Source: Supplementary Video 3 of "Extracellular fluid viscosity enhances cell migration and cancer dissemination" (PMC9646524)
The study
The authors culture human MDA-MB-231 breast cancer cells in media of different viscosity, adjusted with methylcellulose, and test how viscosity affects the cells and their actin cytoskeleton. 0.77 cP is ordinary medium; 8 cP is raised viscosity.

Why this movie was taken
It is part of the description of actin dynamics in cells on flat collagen-I-coated glass. Cells express β-actin fused to both mRFP and photoactivatable GFP. Red (bottom row) shows the tagged actin and is used to locate the cell edge before activation; green (top row) reports tagged actin whose GFP has been switched on by ultraviolet light. Left: 0.77 cP; right: 8 cP. At t = 0 the spot marked X (magenta in the frames) receives a 405 nm pulse (500 ms in the methods). Live confocal microscopy; printed clock in m:s, from -00:10 to 00:33, 30 frames; exact frame spacing in this file is not stated. Scale bar 25 µm.

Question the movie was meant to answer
How does tagged actin move and how does the cell edge behave after local photoactivation, and does this differ between the two viscosities?

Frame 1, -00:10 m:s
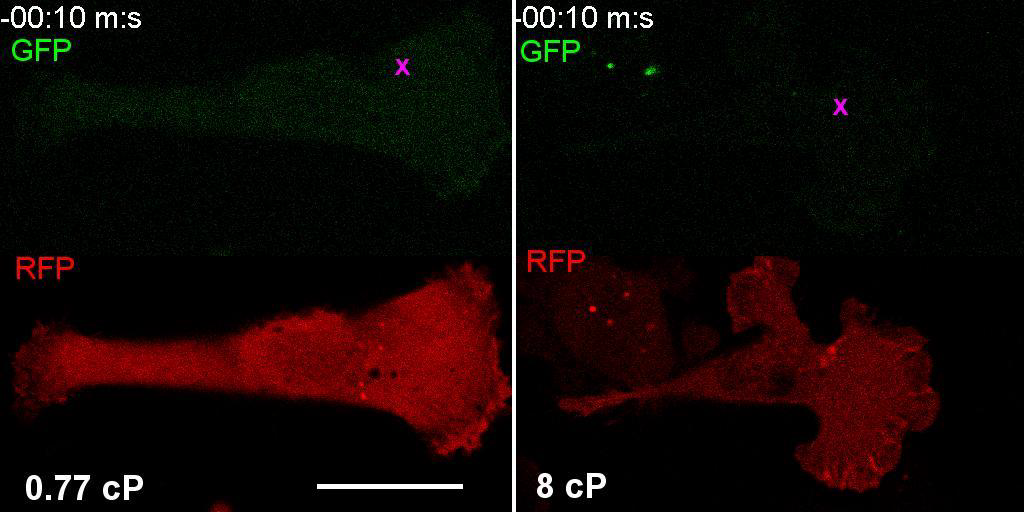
Each of these migrating breast cancer cells holds actin in two exchanging pools: filaments that form the cortex, bundles and front meshwork, and soluble monomers that diffuse through the cytoplasm. In crawling cells generally, monomers add to filament barbed ends at the leading edge and push the membrane outward, while older filaments flow rearward and disassemble, returning subunits. The 405 nm pulse will mark actin at one place behind the front, so GFP arriving elsewhere within seconds would mainly report mobile subunits, and signal that stays put would suggest filament-bound actin.

For now that actin is still dark: GFP barely outlines either cell, a baseline of slight prior activation or background. The bright GFP specks at 8 cP lie over the neighbouring cell, so they are not pulse-released actin. RFP shows both cells polarized, with a narrow rear and a broad front. The 0.77 cP cell has a fan edged with short spikes and small ruffles; the 8 cP cell spreads into several rounded, lamellipodium-like lobes with short actin-rich streaks, perhaps bundles or folds. One cell per condition cannot establish that viscosity causes this difference. The 0.77 cP cell also has brighter RFP, probably from higher expression, so timing and distribution will be more telling than raw GFP brightness.

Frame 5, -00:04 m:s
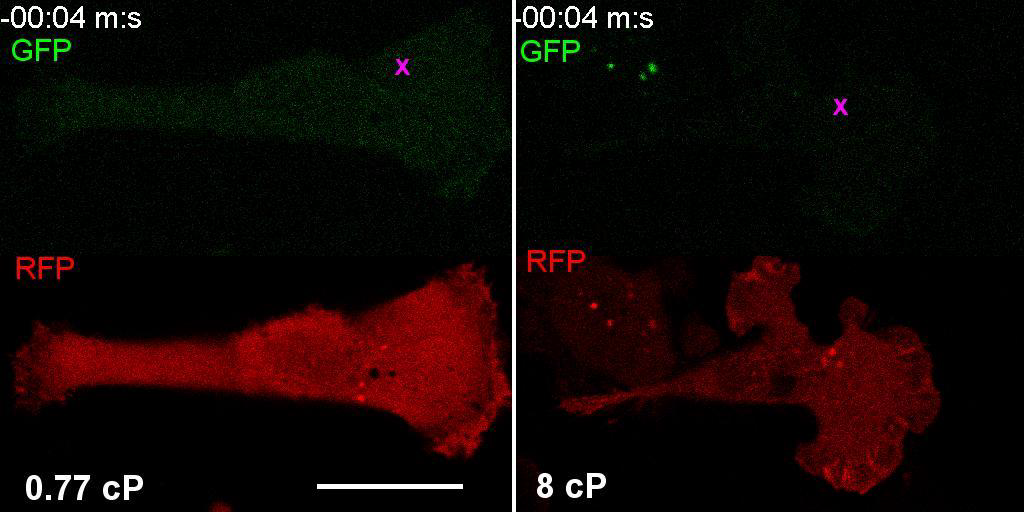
Both cells are already remodelling actin at their margins before the pulse, so this stretch gives a baseline for the fronts. In the 8 cP cell, the short actin-rich streaks and folds at the rims of the lobes shift and change brightness within seconds, and the tip of the upper lobe takes on a more scalloped, ruffled edge. The indented middle of its forward lobe starts to fill, the edge there moving out by 0.2–0.4 µm in six seconds while the lower lobe stays put. In the 0.77 cP cell, RFP-actin ruffles near the upper front and at the lower corner slide rearward by roughly 0.3–0.4 µm, with no net advance of the edge. Rearward movement of front structures is therefore visible in this cell, although ruffles folding back over the cell would look much the same as filament network flowing inward.

Photoactivatable GFP stays at its faint baseline in both cells, including at the target, so imaging alone is not noticeably switching it on. In the neighbouring cell, one elongated GFP speck resolves into two about 2 µm apart. With RFP specks at matching positions, these are probably mobile vesicles holding tagged or autofluorescent material.

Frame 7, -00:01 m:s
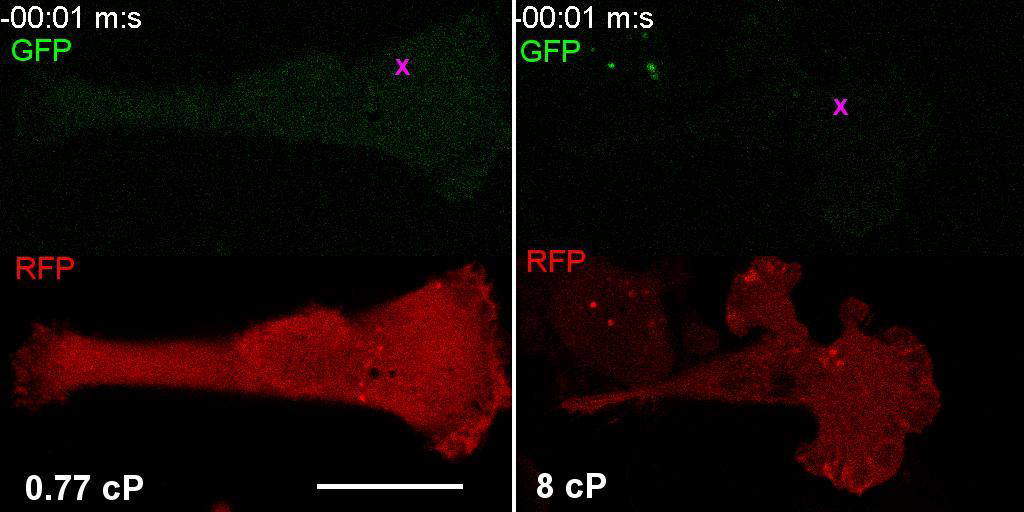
Both cells reach the pulse with their overall shape almost unchanged, while the middle of the 8 cP forward lobe keeps filling out by a further 0.1–0.2 µm. In the 0.77 cP cell, assembly and rearward movement stay close to balance: ruffles continue to slip inward and the edge makes no net gain. A compact RFP-actin spot appears just inside the flank of its fan, near the front, and stays in place through the last second. It could be a small actin patch or a vesicle entering the focal plane. The two round, actin-free inclusions behind the fan barely move, so they are probably vacuoles or lipid droplets sitting in a slow-moving cell body.

In the 8 cP cell, the short actin streaks become less distinct. The streaks may be disassembling or folds may be flattening, but a slight focus change would look similar.

GFP at both targets remains at baseline. The neighbouring cell's specks rearrange from one frame to the next, consistent with mobile vesicles.

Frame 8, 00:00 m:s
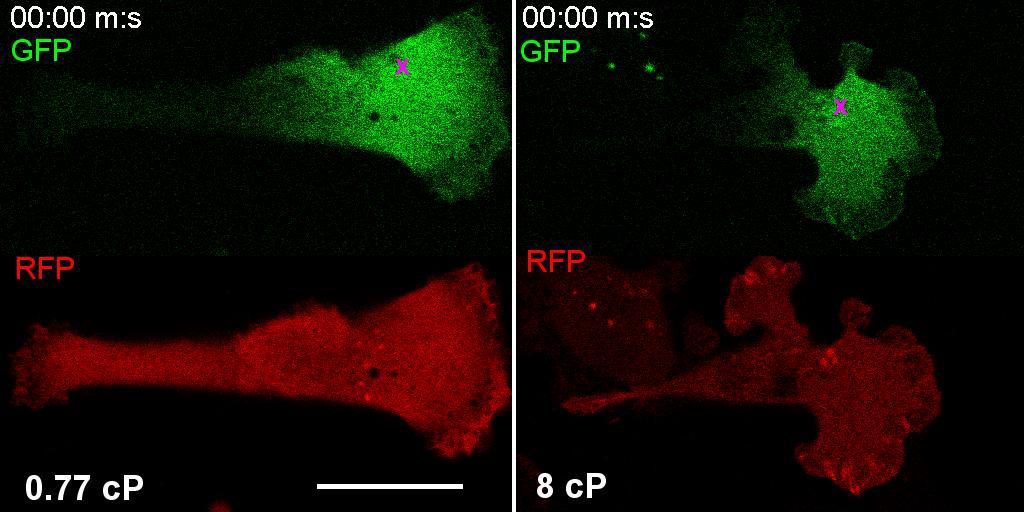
The pulse has switched on tagged actin across the body of each front, but in the 8 cP cell the thin outer margin of the lobes stays largely unlabelled. Relative to RFP-actin, a zone about 1–4 µm behind the edge carries only a fifth to a third of the label in the interior. This zone follows the outline of the lobes, and cytoplasm equally far from the target in the lower part of the front is much brighter, so it probably marks a lamellipodium packed with filaments that were not activated. A faint line at the very edge is already better labelled than the zone behind it, so the first activated subunits may be joining filaments there.

The 0.77 cP margin is also less labelled than its interior. In both cells GFP grades off rearward, leaving the tail dark, and the smooth signal, interrupted by actin-free inclusions, suggests much of it is soluble.

Label lies about 20 µm from the target at 0.77 cP. Actin monomers, measured elsewhere at several µm²/s, would typically diffuse only about 5 µm in a second, so the 405 nm light probably also activated actin well beyond the X. My first note therefore overstated early distant GFP as a sign of mobility.

Neither outline visibly responds within this frame. The compact RFP spot on the 0.77 cP flank is gone, so it was short-lived or left focus.

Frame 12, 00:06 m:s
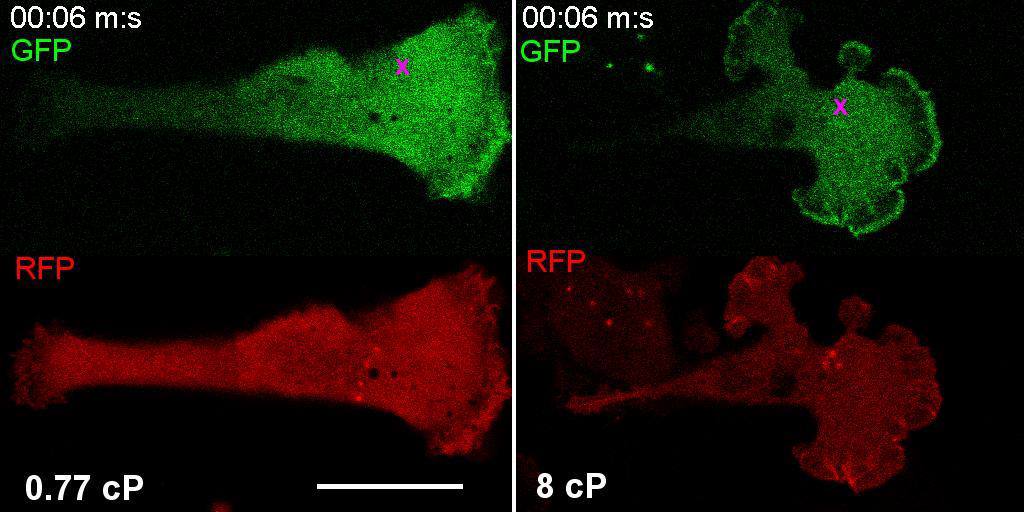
Soluble actin switched on by the pulse is now being built into the very edge of the 8 cP lobes and starts moving inward from there. GFP-actin outlines the front lobes by 2 s and forms a sharp, nearly continuous rim by 6 s. The rim's inner boundary lies about 0.6 µm behind the edge at 2 s and 1.5 µm at 6 s, while the older lamellipodium behind it stays dark. That order, edge first and depth later, is what assembly at barbed ends facing the membrane followed by rearward flow would give. RFP at these margins rises by only about a seventh on the forward lobe and not at all on the lower one, so new subunits mostly replace old ones in an existing network. The upper lobe, about 18 µm from the target, begins to fill within 3 s and then gains its own rim, while the interior dims.

The 0.77 cP front behaves differently. Its margin, dim at first, brightens at all depths together and nearly matches the interior by 3–6 s, with no dark zone and no travelling boundary. Its ruffles probably hold mostly exchangeable or soluble actin, or are too thick and folded to resolve flow. GFP also reaches farther into the narrow rear.

The 8 cP forward lobe has gained only about 0.2 µm since the pulse, so most of its assembly is going into rearward flow.

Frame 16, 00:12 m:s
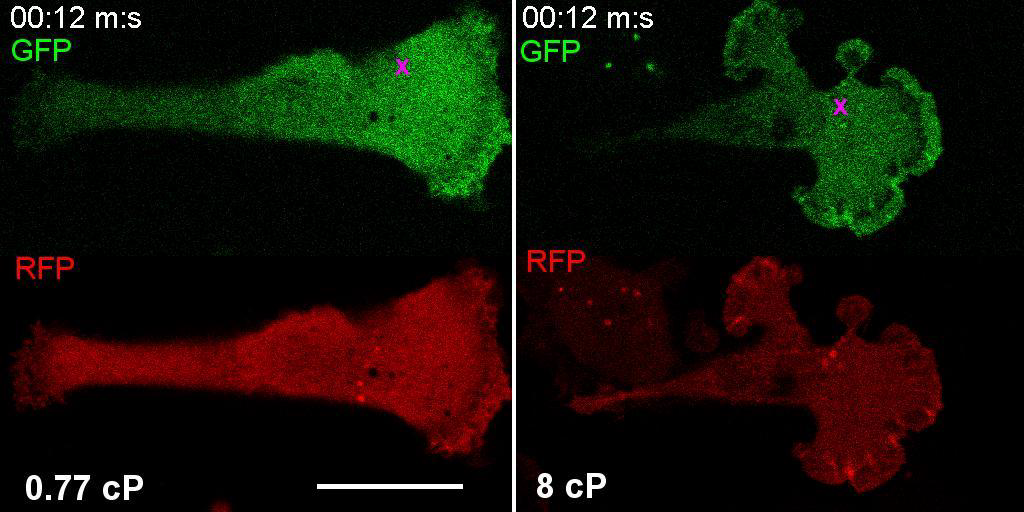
Newly labelled filaments are being carried inward from the 8 cP cell's edge while fresh subunits keep joining there. The sharp GFP-actin line on the front lobes thickens into a band roughly twice as wide, its inner boundary moving from about 1.5 to 2.8 µm behind the edge at a nearly constant 10–12 µm/min. The dark lamellipodium ahead of the boundary stays dark until the band reaches it, which argues against subunits simply exchanging throughout the meshwork. In the lower lobe an RFP-actin streak, visible independently of photoactivation, also travels inward at a similar or slightly faster rate, so the network itself is moving. This exceeds the 0.5–7 µm/min reported for lamellipodia of several cultured cell types (PMC2535565).

The forward lobe also advances: its upper and middle parts have gained about 0.4–0.6 µm since the pulse, so assembly there slightly exceeds flow. The tail tip, still before the pulse apart from a few tenths of a micrometre, has drawn in by more than 1 µm. The small protrusion beside the front gains a rim as its neck narrows.

In the 0.77 cP cell, soluble actin keeps spreading down the narrow body, and GFP now faintly fills the spiky rear about 60 µm behind the target, smoothly and still graded, as expected for diffusion from a broadly activated front. Its front ruffles stay bright and slip rearward more slowly, without a labelled band.

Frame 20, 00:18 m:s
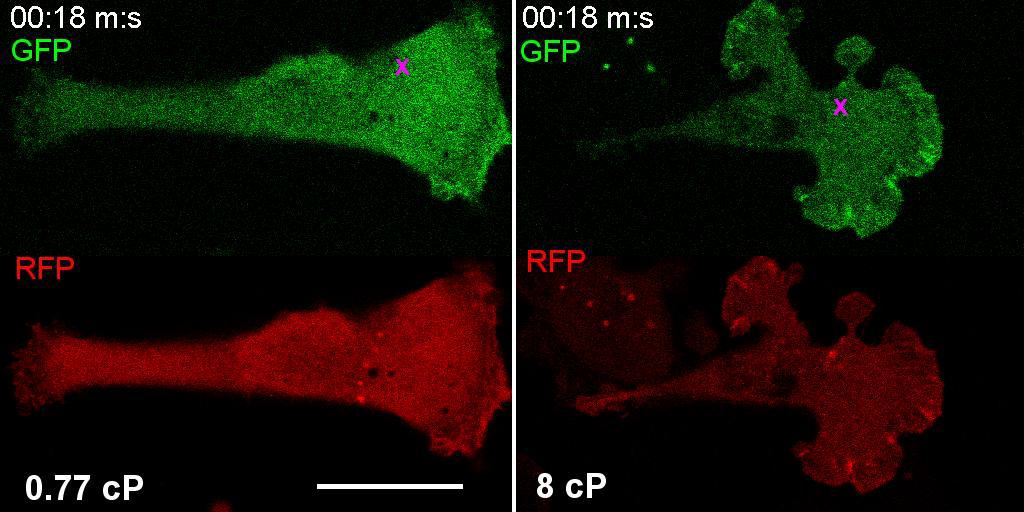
The labelled lamellipodial network keeps flowing inward in the 8 cP cell and has nearly replaced the old one. The GFP-actin band on the forward lobe now reaches about 4 µm behind the edge, having moved at the same rate since it formed, and only a narrow dim strip still separates it from the labelled interior. A constant rate fits transport of the network better than spread by diffusion. The RFP streak in the lower lobe has travelled inward by several micrometres too, at roughly 14 µm/min. On the forward lobe, RFP itself has become denser behind the edge, and the denser zone widens inward with the GFP band, so filaments assembled recently are packed more closely there. Brighter GFP streaks stand out near the lobe margins and notches, mostly matching RFP streaks, which probably mark bundles or folds within the moving network.

The forward lobe has gained about 0.8 µm over its upper and middle parts since the pulse, while the lower lobe has not moved. The tail tip has drawn in by about 2 µm and fills faintly with soluble label.

In the 0.77 cP cell, the front dims relative to the narrow body as soluble actin evens out, though bleaching may add to this. Its ruffles stand out along the lower front margin and keep slipping rearward at about 3–5 µm/min, with no clear advance of the edge.

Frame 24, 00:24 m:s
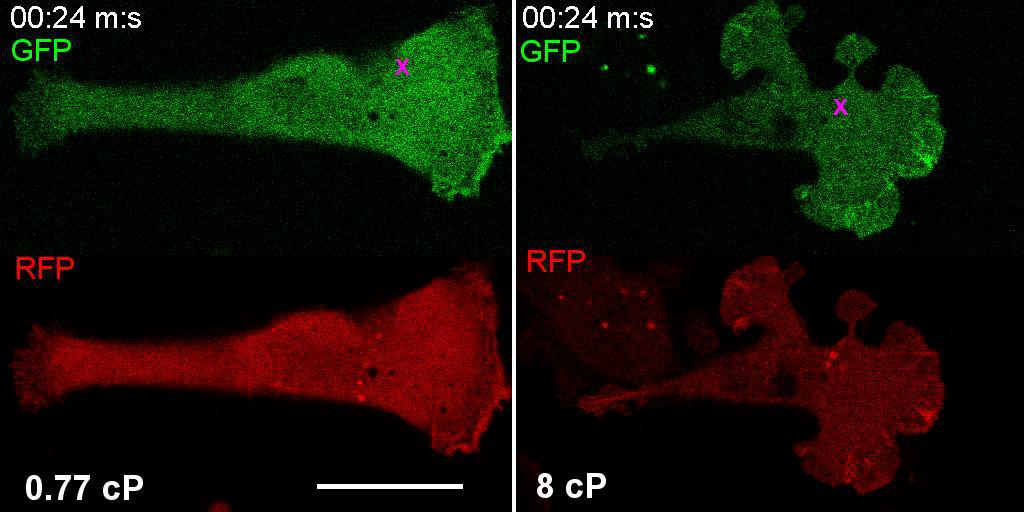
The inflowing labelled network now meets the labelled interior of the 8 cP cell, so the dark lamellipodial strip disappears by 24 s. Relative to RFP, GFP becomes almost even from the edge to about 5 µm behind it: in little more than 20 s the forward lobe has exchanged its older filaments for ones carrying activated subunits. GFP-actin streaks strengthen along that lobe, especially its lower flank, and RFP rises there too, so local filament density is probably increasing or a fold is thickening. Streaks in the neighbouring lower lobe fade at the same time, which suggests that each lobe remodels on its own schedule.

The forward lobe continues its slow advance, about 1–1.2 µm since the pulse over most of its width, and the tail tip is drawn in by nearly 3 µm. The small protrusion changes from round to angular, on a neck now thinned to about 1 µm.

In the 0.77 cP cell, GFP and RFP gather into a narrow bar along the edge of the lower front corner, with a dimmer strip behind it, probably a ruffle or bundle at the margin. A faint sliver beyond that corner disappears by 24 s, so a thin fold may have withdrawn or left focus. Soluble actin continues to equalize toward the rear of both cells.

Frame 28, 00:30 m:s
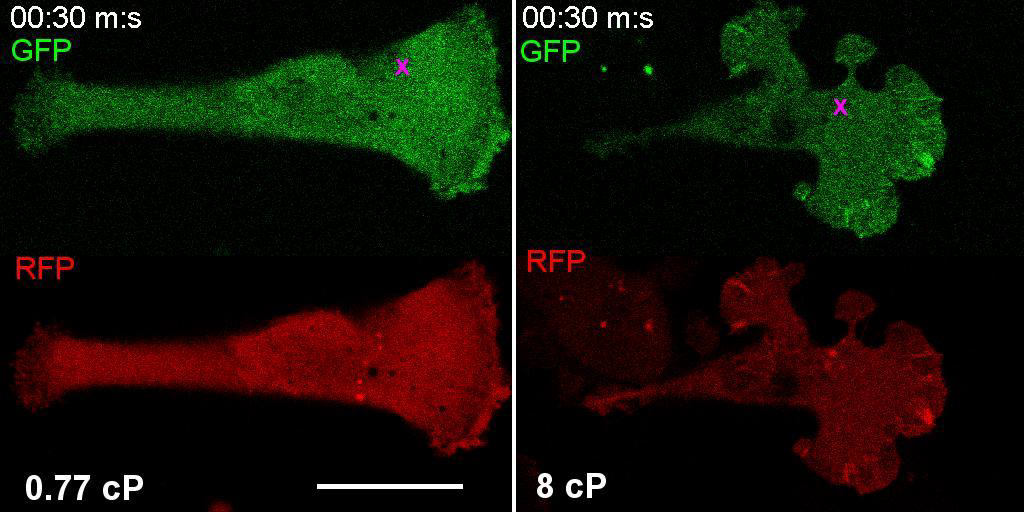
The two cells are still rebuilding their margins locally, and the pulse-labelled actin now follows structures already present. In the 8 cP cell, the GFP-actin streak on the forward lobe's lower flank condenses into a compact patch matched by RFP, so filaments are probably bundling or a fold is thickening there. The forward lobe keeps advancing, reaching about 1.3–1.7 µm beyond its position at the pulse over its upper and middle parts, or 2–3 µm/min. The tail tip continues to draw in, by 3.6–3.8 µm so far, so front extension and rear retraction go on together. The small knob at the rear shoulder of the lower lobe rounds up as the margin beside it draws in, although a fold curling through the focal plane would look similar.

In the 0.77 cP cell, the lower front corner spreads forward by roughly 1 µm over several frames, and the GFP bar at its edge becomes broader and less distinct. Labelled subunits are probably feeding this small ruffle or protrusion, though it is too local to count as advance of the whole front.

Soluble label changes little now, with only a slight front-to-rear gradient at 0.77 cP, so most redistribution is already over.

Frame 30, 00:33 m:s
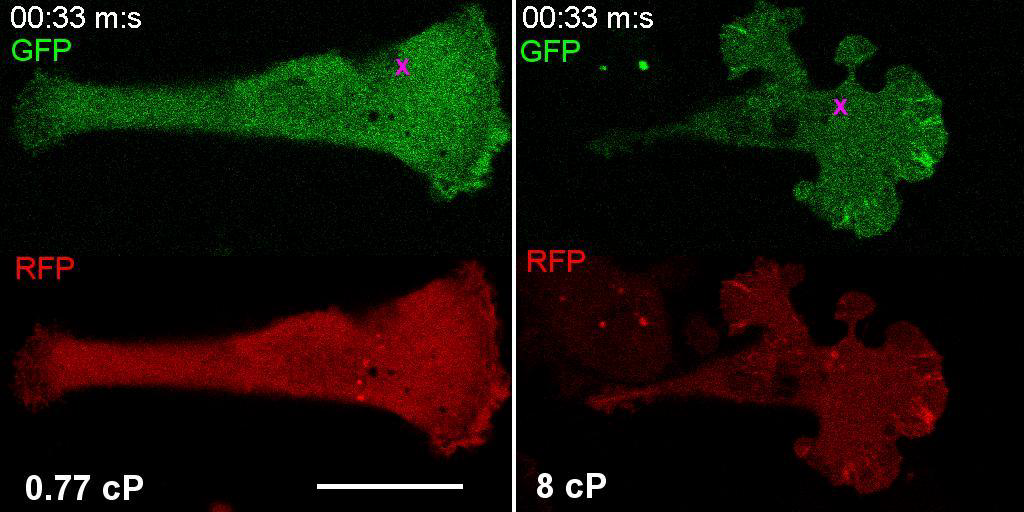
Both cells end the movie still reshaping actin locally, with the pulse-labelled subunits now mixed into their networks. In the 8 cP cell, the compact patch on the forward lobe's lower flank opens back into an elongated, oblique streak in GFP and RFP, and finer streaks higher on that lobe sharpen. My last note's "condensing" was therefore brief, which fits a shifting fold or rearranging bundle better than steady compaction. The rear knob persists, so the drawn-in membrane is probably a real shape change.

At 0.77 cP, the front corner keeps its small ruffle without spreading much further. Small actin-free inclusions behind it show more clearly, probably vesicles or droplets moving into focus.

Over the 33 s since the pulse, the 8 cP forward lobe has advanced by about 1.4–1.8 µm over most of its width and the tail tip has drawn in by more than 4 µm, while the lower lobe and the 0.77 cP front as a whole have made no comparable move. Label entered the 8 cP edge first and flowed inward with the network; at 0.77 cP it filled the margin evenly while ruffles slipped rearward more slowly. Unequal expression, different front shapes, broad activation and one cell per condition prevent attributing this to viscosity.

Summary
Crawling cells keep actin as soluble monomers that exchange with filaments at the cortex and front. Before the pulse (-00:10 to -00:01), both cells remodelled their margins while photoactivatable GFP stayed near baseline. At 00:00, GFP-actin appeared across much of both fronts, probably because activation reached well beyond the target, but the filament-rich outer margin of the 8 cP lobes stayed largely dark. Label then entered that margin from the edge: a sharp rim by 00:06 became a band about 2.8 µm deep by 00:12 and 4 µm by 00:18, and met the labelled interior by 00:24. The band's inner boundary moved at a nearly constant 10–12 µm/min, and an RFP-actin streak in the lower lobe moved inward at about 14 µm/min. Together these indicate assembly at the edge followed by fast rearward flow. At 0.77 cP the margin filled at all depths together within 3–6 s, while RFP ruffles slid rearward at about 3–5 µm/min. Soluble label reached the 0.77 cP rear by about 00:12 and the 8 cP tail by about 00:18.

From 00:00 to 00:33 the 8 cP forward lobe advanced by about 1.4–1.8 µm over most of its width and the tail tip drew in by 4–4.5 µm. The 0.77 cP outline changed little.

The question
This movie answers partly. Tagged actin spreads through the cytoplasm within seconds and nearly equalizes by 00:24 to 00:33. At 8 cP it is assembled at the edge and carried inward (compare 00:02, 00:06, 00:12 and 00:18) while the forward lobe creeps outward at 2–3 µm/min, so edge assembly there totals roughly 12 µm/min. At 0.77 cP front structures move rearward about half as fast or less, no labelled band forms, and only a lower front corner spreads by about 1 µm, though the foremost edge meets the field boundary. The two cells therefore differ, and a companion movie of one Lifeact-labelled cell per condition also shows the front growing farther at 8 cP. Whether viscosity is the cause remains open here: there is one cell per condition, and expression, front shape and extent of activation differ. Broad activation also prevents measuring transport from the target.

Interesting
1. The 8 cP cell's tail tip moves by only a few tenths of a micrometre before the pulse, then draws in steadily from about 00:05 at roughly 8–9 µm/min, while the 0.77 cP rear stays put. Rear adhesions may be releasing under myosin tension; an effect of the 405 nm light cannot be excluded. I am confident of the retraction but not of its cause. Imaging paxillin and myosin II, with and without blebbistatin and with a mock pulse, in many cells would test it.

2. Rearward flow in the 8 cP lobes is faster than the 0.5–7 µm/min reported for lamellipodia of several cultured cell types (PMC2535565), although the lobe is advancing. Weak coupling of the network to adhesions or unusually fast assembly could explain it. I am confident of the inward movement and less sure of its exact speed, which differs between the band and the streak. Cytochalasin D or Arp2/3 inhibition should slow or abolish it, and speckle imaging in many cells at both viscosities would show whether the difference is general.

3. A broad-based 8 cP protrusion narrows at its neck from more than 2 µm before the pulse to about 1 µm by 00:24, as its head turns from round to angular. Membrane beside it may be withdrawing while its tip stays attached. I am confident of the shape change and unsure of the mechanism. A membrane marker, adhesion imaging and z-stacks would separate this from a lifted fold.

